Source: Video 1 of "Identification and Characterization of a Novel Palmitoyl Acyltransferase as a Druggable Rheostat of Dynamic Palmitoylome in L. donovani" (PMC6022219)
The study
The authors catalogue the palmitoyl acyltransferases of L. donovani, predict which of its proteins are palmitoylated, and use the palmitoylation inhibitor 2-bromopalmitate (2-BMP) to test what palmitoylation does in promastigotes, the flagellated stage grown in culture.

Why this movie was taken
It is the untreated control for a motility test; a companion movie shows 2-BMP-treated parasites. Mid-log promastigotes (the study used strain AG83) were kept without drug alongside cultures treated for 72 h, washed twice and resuspended in PBS, and filmed live on a Nikon Ti Eclipse microscope. No fluorescent marker is described for this assay; the image is a single greyscale transmitted-light panel (the exact contrast method is not stated). The file has 190 frames of 248 by 252 pixels, with no printed clock, label or scale bar. The paper analyses flagellar beating over 60 s recordings, but the frame interval and playback speed of this file are not given.

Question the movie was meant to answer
How do an untreated promastigote and its flagellum behave over time, as a baseline for comparison with drug-treated parasites?

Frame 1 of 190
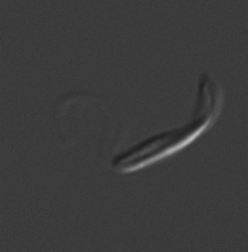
This is a single Leishmania promastigote, the flagellated stage that lives in the sand fly and grows in culture. A corset of microtubules beneath its membrane keeps the body long and slender, and a single flagellum emerges from a pocket at the anterior end. In the flagellum, dynein motors slide the microtubule doublets of a 9+2 axoneme, with a paraflagellar rod alongside. Work on Leishmania and related trypanosomatids shows that waves running from tip to base pull the cell forward flagellum-first, whereas base-to-tip, cilium-like strokes reorient it. Palmitoylation, the attachment of a fatty acid to cysteines, helps anchor some proteins to membranes, including flagellar ones. This untreated cell sets the motility baseline against which 2-BMP will be judged.

The parasite here has the expected slender shape, with its body bending into a narrow, curled end. A very faint arc looping beyond the opposite, blunter end is probably the flagellum, caught in a deep bend, which would make that end anterior and the curled end the tapering posterior. Its thinness, defocus or rapid motion could explain the weak contrast. One frame cannot show whether the flagellum is beating or which way its waves travel; later frames must test both this and the polarity.

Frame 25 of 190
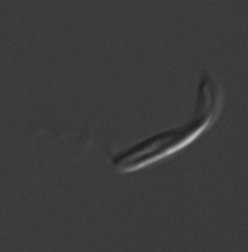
The flagellum is actively beating, so its dynein motors are working, yet the beat is not carrying the parasite anywhere. The faint filament takes a different shape almost every time it can be seen: a deep loop on one side of the cell, then a curve across to the other side, then an extended S-shaped wave that visibly joins the blunt end. That continuity settles the polarity suggested earlier: the blunt end is anterior, and the curled end is the posterior. Some frames hold two outlines of the filament, one on each side of the cell, so it can probably cross over within a single exposure.

Early in this interval, blurred elongated shapes sweep across the field within about three frames. They are probably other promastigotes swimming out of focus, so cells here can travel. This parasite keeps its place and its bend, with at most a slight rocking at the flagellar end. It is therefore probably stuck to the glass along its body or tail, with the microtubule corset helping it resist deformation; strokes that cancel out are less likely. Tip-to-base and base-to-tip waves cannot yet be told apart, nor a beat frequency given.

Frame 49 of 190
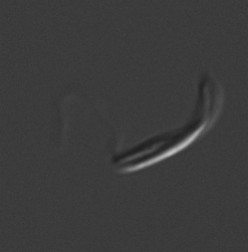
The flagellum keeps beating, with no sustained pause apparent, so its axonemal dyneins are still using ATP to bend the filament. It loops deeply to one side of the cell, extends forward in a shallow wave, loops to the first side again, and in the current frame leaves the anterior end toward the opposite side and hooks back. Between these clear views it often lies on one side in one frame and the other side in the next. Large bends to both sides show that the axoneme can reverse its curvature fully, but shapes this different still cannot reveal whether waves start at the tip or the base.

The body makes no headway, although another long, blurred shape, probably a swimming promastigote, flashes past ahead of it in one or two frames. Its anterior end rocks slightly and its outline narrows and broadens a little, perhaps from small rolls as the beat pushes back on the cell, while the curled posterior hardly moves. That contrast makes attachment near the tail more likely than adhesion along the whole body. The absence of swimming therefore probably reflects tethering, not a weak flagellum.

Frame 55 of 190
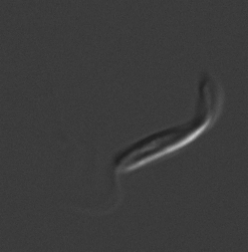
The flagellum swings from one flank of the cell to the other more than once, so its dyneins keep shifting activity between opposing sides of the axoneme. It starts hooked back on one side, straightens into a shallow arch ahead of the cell, and turns its base toward the opposite side while an outer length still arches on the original side. One frame later the base is back on the first side, and by the current frame it has turned sharply to the opposite side again, with the rest curving forward. The middle shape, with the base crossing ahead of the outer filament, hints at a base-to-tip, cilium-like stroke. However, the reversals that follow fit between single frames, so successive views may belong to different beats and wave direction remains open.

With the flagellum on its new side, the anterior body shows a broader, more rounded outline and the mid-body shifts slightly away from it. The cell is probably rolling or flexing under the reaction force. The curled posterior stays put, which still favours tethering near the tail.

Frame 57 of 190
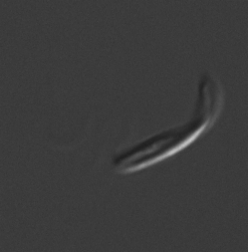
The flagellum reverses again at once. Its base, turned to one side of the cell, swings to the opposite side within a single frame, and the filament there arches high beside the anterior end. By the current frame only faint pieces remain, chiefly a shallow trough ahead of the cell, so the flagellum is probably moving fast or bending out of focus. Dynein activity has evidently switched sides quickly. Because so much of a stroke fits between two frames, the base-to-tip hint in my last note is weaker than I suggested: successive shapes may belong to different phases, or even different beats.

The body answers the stroke. The flank facing the flagellum flattens, the anterior narrows, and the mid-body bows slightly toward the opposite flank, undoing the previous change. This reversibility fits elastic flexing or a small roll under reaction forces, with the microtubule corset probably restoring shape. The curled posterior stays fixed, consistent with tethering.

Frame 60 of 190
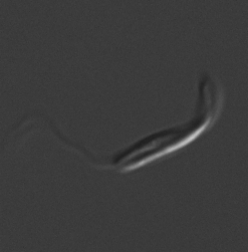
The flagellum goes from a fast, barely visible phase to an extended wave whose bends alternate in direction, showing that dyneins on opposing sides of the axoneme are probably active in different segments at once. A faint hump appears ahead of the cell, then an arch joined to the anterior end. Finally the filament dips at its base, rises to a crest and turns down near the tip, where it fades or doubles, probably because that end is moving fastest.

In the last step the crest lies farther from the cell and a reverse bend has appeared at the base, as a base-to-tip wave would produce. However, the trough seen far out at the start could equally have travelled inward to become that basal dip, so direction remains unresolved at this sampling.

The mid-body flank arches outward again and the opposite edge straightens, reversing the previous flex or roll. The fixed tail still fits tethering: even this extended wave does not pull the cell forward.

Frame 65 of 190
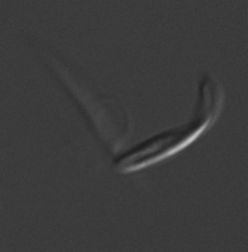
The flagellum slows briefly, then folds sharply, showing that its dyneins can bend the outer and basal axoneme differently. It holds nearly the same forward-curving shape for two frames. The outer bend then stays roughly in place while a tighter bend grows nearer the cell and the base turns away; next the filament is compressed into a compact S with a new reverse bend at its base. Change building up near the base modestly favours base-to-tip bending, but single-frame jumps still prevent following one wave.

A broad, blurred, elongated shape crosses past the anterior end. It is probably a second promastigote swimming out of focus, since the resident's flagellum is visible separately just before. It advances about a body length per frame, narrow end first, so cells here can probably swim freely, supporting tethering of the resident. The arc beside the resident's anterior is probably its own flagellum, swung across; the facing flank flattens again, while the tail stays fixed.

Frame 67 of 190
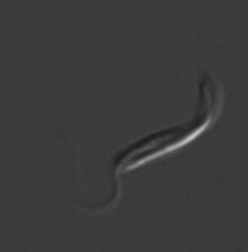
The resident parasite's flagellum reverses from a deep, rounded loop beside one flank to an equally pronounced bend on the other, so the dyneins driving opposing bends are both working. The loop stays on the first side and opens for one frame; by the next, the base has swung across, with the filament bowing out and hooking forward. A very faint outer limb seems to run back toward the original side. If it is the distal flagellum lagging behind the base, that would suit a base-to-tip stroke, but one frame spans the whole crossing, so direction remains unproven.

The passing shape separates from the loop, grows more diffuse and leaves, confirming that the arc belonged to the resident and strengthening the case for a second, freely swimming promastigote, probably moving farther out of focus.

As the flagellum crosses, the resident's newly facing flank flattens and the opposite flank arches outward. This again fits elastic flexing or a small roll around a tethered posterior, which stays in place.

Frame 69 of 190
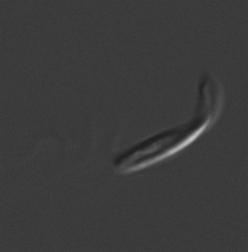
The flagellum enters a fast phase and probably swings back across the anterior end, the dyneins behind the opposite bend taking over. Its strong bend on one side leaves only a faint trace in the same place one frame later, as if it stayed there for just part of the exposure, unless that trace is carry-over between frames. Now that side is empty. Two very faint streaks rise beside the anterior on the other side, and a weak hump lies farther ahead. These may be one filament caught at several positions, though the hump could be an out-of-focus neighbour. The flagellum has not been lost or stopped; its beat is outrunning the frame rate, so wave direction cannot be read here.

The body records the stroke better: by the first step the flank the flagellum left bows outward and the opposite flank straightens, reversing the last change. The shape then nearly holds, and the tail stays fixed, consistent with elastic flexing or a small roll about a tether.

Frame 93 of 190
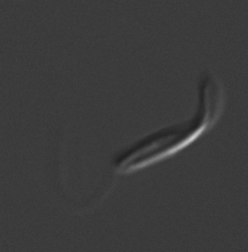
The flagellum keeps up a vigorous beat that now repeats a recognisable set of shapes, so its dyneins are producing a regular waveform and not random bending. It extends ahead in a shallow wave, dips its base toward the body's convex flank, curls into a deep U there, crosses to a tight, clear loop over the concave flank, fades, and extends again. Extended waves return about every nine or ten frames, and loops and deep U-shapes recur between them, the last U in the current frame. This need not be the true beat period: the filament can cross between flanks from one frame to the next, so a faster beat sampled at nearly the same phase could produce the same slow repeat. In each repeat the base bends toward the convex flank after the extended wave, as a base-to-tip stroke would, but such sampling can also reverse the apparent order. Where it can be traced, the filament is about as long as the body, so this control cell's flagellum is not obviously shortened.

The parasite still makes no headway, supporting a tether. Its convex flank bows outward with each concave-side loop and recovers as the wave extends, so the body probably rocks in step with the beat. The body-to-tail junction looks slightly more sharply bent by the end, but the change builds slowly, so a small change in focus or height is as likely as settling.

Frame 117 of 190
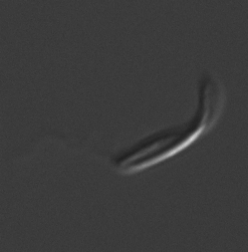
The flagellum keeps bending deeply toward both flanks, so dyneins driving the two bend directions remain active. The repeating set of shapes continues: an extended wave with a low crest, the base turning into a deep U on the convex side, a tight loop over the concave flank, then a faint phase and another extended wave, as in the current frame. Extended waves still return every nine or ten frames. Within one repeat the filament lies on the convex side, the concave side, the convex side and the concave side again in four successive frames, and one frame holds faint bends on both flanks. The beat is therefore probably faster than the slow repeat suggests, and neither its period nor its wave direction can be read from it.

When the concave loop forms, the flank facing it flattens and the convex flank bows outward, repeating the earlier flex or roll. The body then returns over the next few frames, as it did after the previous loops. If each frame catches a different beat at a slightly later phase, this slow return may be body rocking seen in apparent slow motion, not a true lag. The parasite still gains no ground and its tail stays in place, consistent with tethering.

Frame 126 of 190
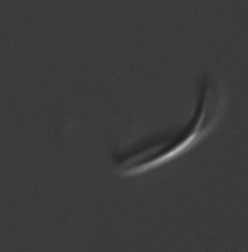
The flagellum switches flanks again and again, so opposing dynein sets are still alternating. After the forward extension only faint pieces show. The filament then forms a deep U on the convex side, a loop on the concave side one frame later, and a U on the convex side in the next. It draws in toward the cell on that side, swings across into an arch on the concave side, and now leaves only a faint trace there, probably because it is moving fast or out of focus. Switches this quick keep wave direction unresolved.

With the last crossing, the flank facing the flagellum flattens and the sharp body-to-tail bend seems to open into a smoother curve. Part of this repeats the usual rocking with a concave-side bend. However, the body and the tail both soften together, so the whole cell has probably moved slightly out of the focal plane, by tilting or lifting or through a drift in focus, and a blurred junction can look less bent than it is. The tail end keeps its position across the field, so the tether holds, but this view cannot show whether it pivots or twists.

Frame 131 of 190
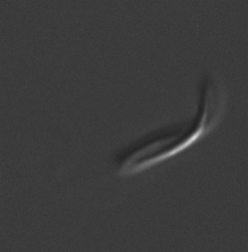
The flagellum swings rapidly between flanks, so opposing dynein sets keep alternating. From the concave side the filament reaches the convex side, where a faint streak becomes a wide, shallow loop. It then returns to the concave side, with its base hooking up at the anterior tip, and by the current frame a barely visible loop lies on the convex side again. Most of the filament is too faint to show where each bend starts.

The body follows these strokes. With the flagellum on the convex side, the anterior narrows and the concave flank arches outward; on the return, the anterior broadens and the convex flank bows out, and with the latest swing this reverses once more. Such quick reversals fit a body rolling or flexing about a tether, with the tail still in place. The body-to-tail bend looks sharper again, but the tail has also regained some crispness, so part of that change is probably the cell returning toward the focal plane. The body stays softer than it was earlier.

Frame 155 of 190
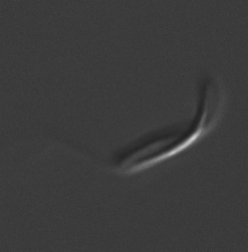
The flagellum keeps running through its repeating set of shapes, so axonemal dynein activity shows no sign of running down this late in the recording. From near invisibility it extends ahead in a shallow arch, fades, curls into a tight loop beside the concave flank, opens into a forward wave, dips its base toward the convex flank, loops over the concave flank once more, and now extends as a low-crested wave. Extended waves are still nine or ten frames apart. Bends on the convex side also appear between them but are faint, so this is not a shift to one flank, and wave direction remains unresolved.

Partway through, a broad, very blurred shape crosses over the resident's body and away beyond its concave flank in about three frames. It is probably another promastigote swimming well out of focus, and the resident's failure to move off again points to a tether.

The body follows the beat. During concave-side loops the concave flank flattens and the convex flank bows out, and both changes reverse as the filament extends forward. The basal segment therefore probably transmits torque that flexes or rolls the body. The softer outline during some loops suggests that the cell also tilts slightly out of focus.

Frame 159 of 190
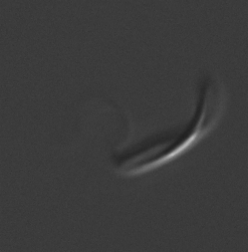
The flagellum goes from an extended wave to a tight loop over the concave flank, so its dyneins switch the basal bend from one side to the other within a few frames. The low-crested wave fades. Faint pieces then suggest that the base dips toward the convex side while an outer length still curls up on the concave side, with opposite bends in different segments. The filament almost vanishes for one frame, probably in a fast stroke, and reappears with its base turned to the concave side and the rest arching over ahead of the cell. That gap hides the crossing, so wave direction stays unresolved.

The body holds its shape until the flagellum vanishes. The concave flank then begins to flatten and the convex flank to bow out, and both go further once the loop appears, while the body-to-tail bend opens slightly. This repeats the response to the earlier compact loop and supports basal torque flexing or rolling the body. The tail stays in place, as a tether predicts.

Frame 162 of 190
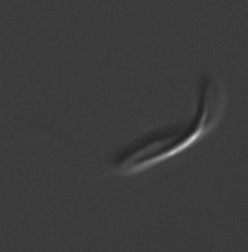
The flagellum gives up its tight loop over the concave flank and unrolls into an extended wave, so dynein activity has probably reversed the basal bend again. The loop is gone after one frame, when the filament is almost invisible and probably moving fast. Faint pieces then appear ahead of the cell, and by the current frame a low crest lies well beyond the anterior. A weak streak leaves the base forward, perhaps dipping slightly toward the convex side. The stretch between them is too faint to trace, so wave direction stays unresolved.

The body recovers more gradually: over three frames the concave flank arches out again, the convex flank straightens and the body-to-tail bend tightens. A similar gradual return followed earlier concave-side loops. It could be elastic, with the microtubule corset springing back against fluid drag. But if successive frames catch different beats at slightly later phases, body rocking that is in step with the flagellum would look equally slow, so a real lag is not shown. The tail stays put, as a tether predicts.

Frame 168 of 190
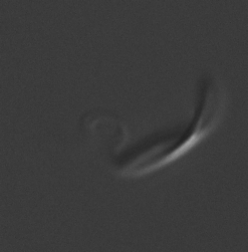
The flagellum curls back into a tight hook over the concave flank, so dyneins have probably driven the basal bend to that side again. After the extended wave, a steep streak remains ahead of the cell while the base dips toward the convex side, and then the filament nearly disappears, with faint bends on both flanks in one frame. An arch emerges beside the anterior on the concave side and becomes a clearer, more compact loop over the next three frames. A similar loop formed nine frames ago, matching the repeat seen earlier. Because whole crossings still fit between frames, that interval is more likely a slow-motion sampling of a faster beat than the beat period itself, and wave direction remains unresolved.

The concave flank flattens and the convex flank bows out as the arch tightens, as in earlier loops. In the last step, however, the entire body and the tail blur abruptly just as the loop becomes crisp. The focal plane has probably shifted relative to the cell, by a lift of the cell or a focus adjustment, so the larger bowing and opening of the body-to-tail bend in that step should not be read as a flagellar stroke. The tail keeps its place.

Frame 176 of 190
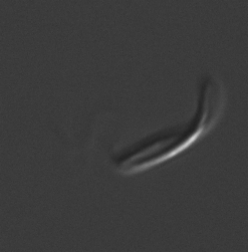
The flagellum leaves its tight hook over the concave flank, extends, and ends as a zigzag with a bend beside the concave flank, so dyneins have taken it through another round of opposing bends. The loop tightens slightly and fades. A very faint extended wave then lies ahead of the cell for about three frames, and its base dips toward the convex side before the zigzag appears. This is the same order as in earlier repeats, though the filament is too weak to follow continuously and wave direction stays unresolved.

Throughout most of this interval the whole parasite, tail included, stays blurred, and then it sharpens in one step as the zigzag appears. Because body and tail lose and regain sharpness together, the cell or the focus has probably moved up or down. The softer outline, the open body-to-tail bend and their sudden recovery therefore cannot be taken as a slow elastic response to the beat. The same loss of focus probably accounts for much of the flagellum's faintness here, so it does not mean that beating weakened. The tail still holds its place, as a tether predicts.

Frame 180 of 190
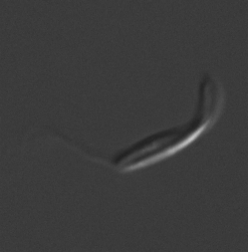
The flagellum unfolds into a long forward wave, so its dyneins are again spreading bends of opposite direction along the axoneme. The zigzag fades and the filament is almost untraceable for two frames, probably in fast motion. It then reappears as a low arch rising from the anterior end. One frame later the crest lies slightly farther out and a shallow reverse bend has formed near the base. This pair is compatible with a base-to-tip wave, but an arch simply opening, or unseen motion between frames, could give the same shapes.

The body barely changes until that last step, when the anterior narrows, the concave flank arches outward, the convex flank straightens and the body-to-tail bend tightens. This is the change expected as an extended wave replaces a concave-side bend, but it is larger than usual and the tail's outline changes with it, so a shift in focus probably contributes. The tail stays in place, so even this extended beat yields no forward progress, as tethering predicts.

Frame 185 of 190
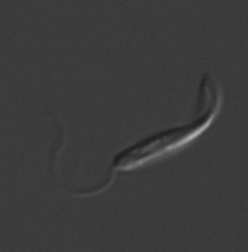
The flagellum's base switches sides rapidly while an outer length keeps curving up on the concave side, so dyneins are probably driving different bends along the axoneme at once. The forward wave first folds into a hook over the concave flank, with a second outline of the tip lying farther out in the same frame. The base then dips toward the convex side, arches toward the concave side for one frame, and turns sharply back into a deep convex-side curve. The last two reversals each fit between successive frames, and the doubled tip suggests fast movement within one exposure, so neither the beat period nor its wave direction can be read.

As the hook forms, the whole cell snaps into sharper focus: the tail turns crisp and small granules, probably organelles, become visible in the anterior. The broader anterior and the changed body-to-tail bend appear in that same step, so they probably reflect the new focal plane more than a stroke. The outline then changes only modestly through the basal reversals. The tail remains in place, consistent with tethering.

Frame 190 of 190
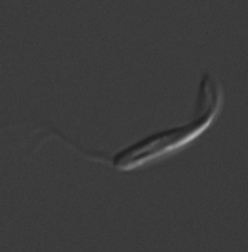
The flagellum makes one more full switch, from a convex-side curve to a tight concave-side curl and then a long forward wave, so its dyneins are still driving large, reversible bends as the recording ends. The base crosses flanks within one frame, while the outer filament forms a zigzag ahead of the cell. The basal bend then curls back more tightly over the concave flank. The filament nearly vanishes, probably in a fast stroke, and returns as a low arch that becomes a clear crest with its tip turned down or blurred double. The hidden stroke again conceals wave direction.

The body outline changes little, but a narrow dark streak inside the anterior sharpens as the base crosses and then persists. A small roll probably brought an internal structure, perhaps the flagellar pocket, into better view, although focus could contribute. The tail stays in place. As a baseline, this cell shows sustained, varied beating while probably tethered; its lack of travel should not be read as weak motility.

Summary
A Leishmania promastigote moves by bending its single anterior flagellum: dyneins slide the doublets of a 9+2 axoneme, while a microtubule corset keeps the body slender. In this untreated cell the flagellum beat throughout frames 1–190 with no sustained pause; the frame interval is unknown, so times are frame numbers only. It ran through a recurring set of shapes: a loop over the concave flank (76, 86, 113, 168), an extended wave (70–71, 89–91, 145–146, 190) and a deep U on the convex side (83, 93, 102). From about frame 60 these shapes returned every 9–10 frames. Yet the filament also switched flanks between single frames (54–56, 110–113, 121–123, 184–186), and some frames hold two outlines (46, 94, 181), so the true beat is probably faster and the slow repeat a sampling effect. The body made no net headway but rocked slightly with the flagellum's side. Softening and sharpening of the whole cell (124–134, 168–176, 181) is mostly a change in focus or height. Blurred elongated shapes, probably swimming promastigotes, crossed in frames 3–6, 32–33, 63–66 and 137–139, while this cell stayed put and was probably tethered near its tail.

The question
The movie answers this partly. This untreated promastigote has a flagellum about as long as its body (62), which bends strongly in both directions to the end. It does not show normal swimming, because this cell is probably stuck. Neither beat frequency nor wave direction can be given. In other work Leishmania beats tip-to-base at about 20–25 Hz and base-to-tip at about 5 Hz (PMC7595685). Here the base bends toward the convex flank after each extended wave (70–72, 79–81, 89–91), which looks base-to-tip, but sampling can reverse apparent order.

The companion film, labelled as 2-BMP-treated, shows a flagellum held nearly still for long stretches. However, its cell matches this one in size, bend, orientation and internal detail after a simple shift, so it may be the same individual. Whether the two films show independent cells should be checked before a drug effect is read from them; one cell per condition could not represent a population anyway.

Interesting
First, the tail stays fixed while the anterior moves and other cells swim past (1–190). I am fairly confident of tethering, but not of its cause. The specialised attachment of Leishmania haptomonads is through the flagellum (PMC11322530), so sticking by the posterior is probably nonspecific contact with glass. Non-stick coatings, gentle flow and side-view imaging could test it.

Second, the body rocks in step with the beat: its convex flank bows out with concave-side loops and recovers with extended waves, on the same 9–10-frame repeat (60–125). The slow recovery (113–118, 159–162) could be elastic return of the corset against drag, or rocking seen in apparent slow motion. I am moderately confident of the coupling and have little confidence in a lag. Fast three-dimensional imaging at fixed focus, with mild microtubule disruption, would help.

Third, tight loops and extended waves may be phases of one asymmetric, cilium-like beat, or the cell may switch beat types, or tethering may alter the waveform. The regular order favours one repeating beat, but this is a guess. High-speed imaging of free and tethered cells, with flagellar tracing, would distinguish these.

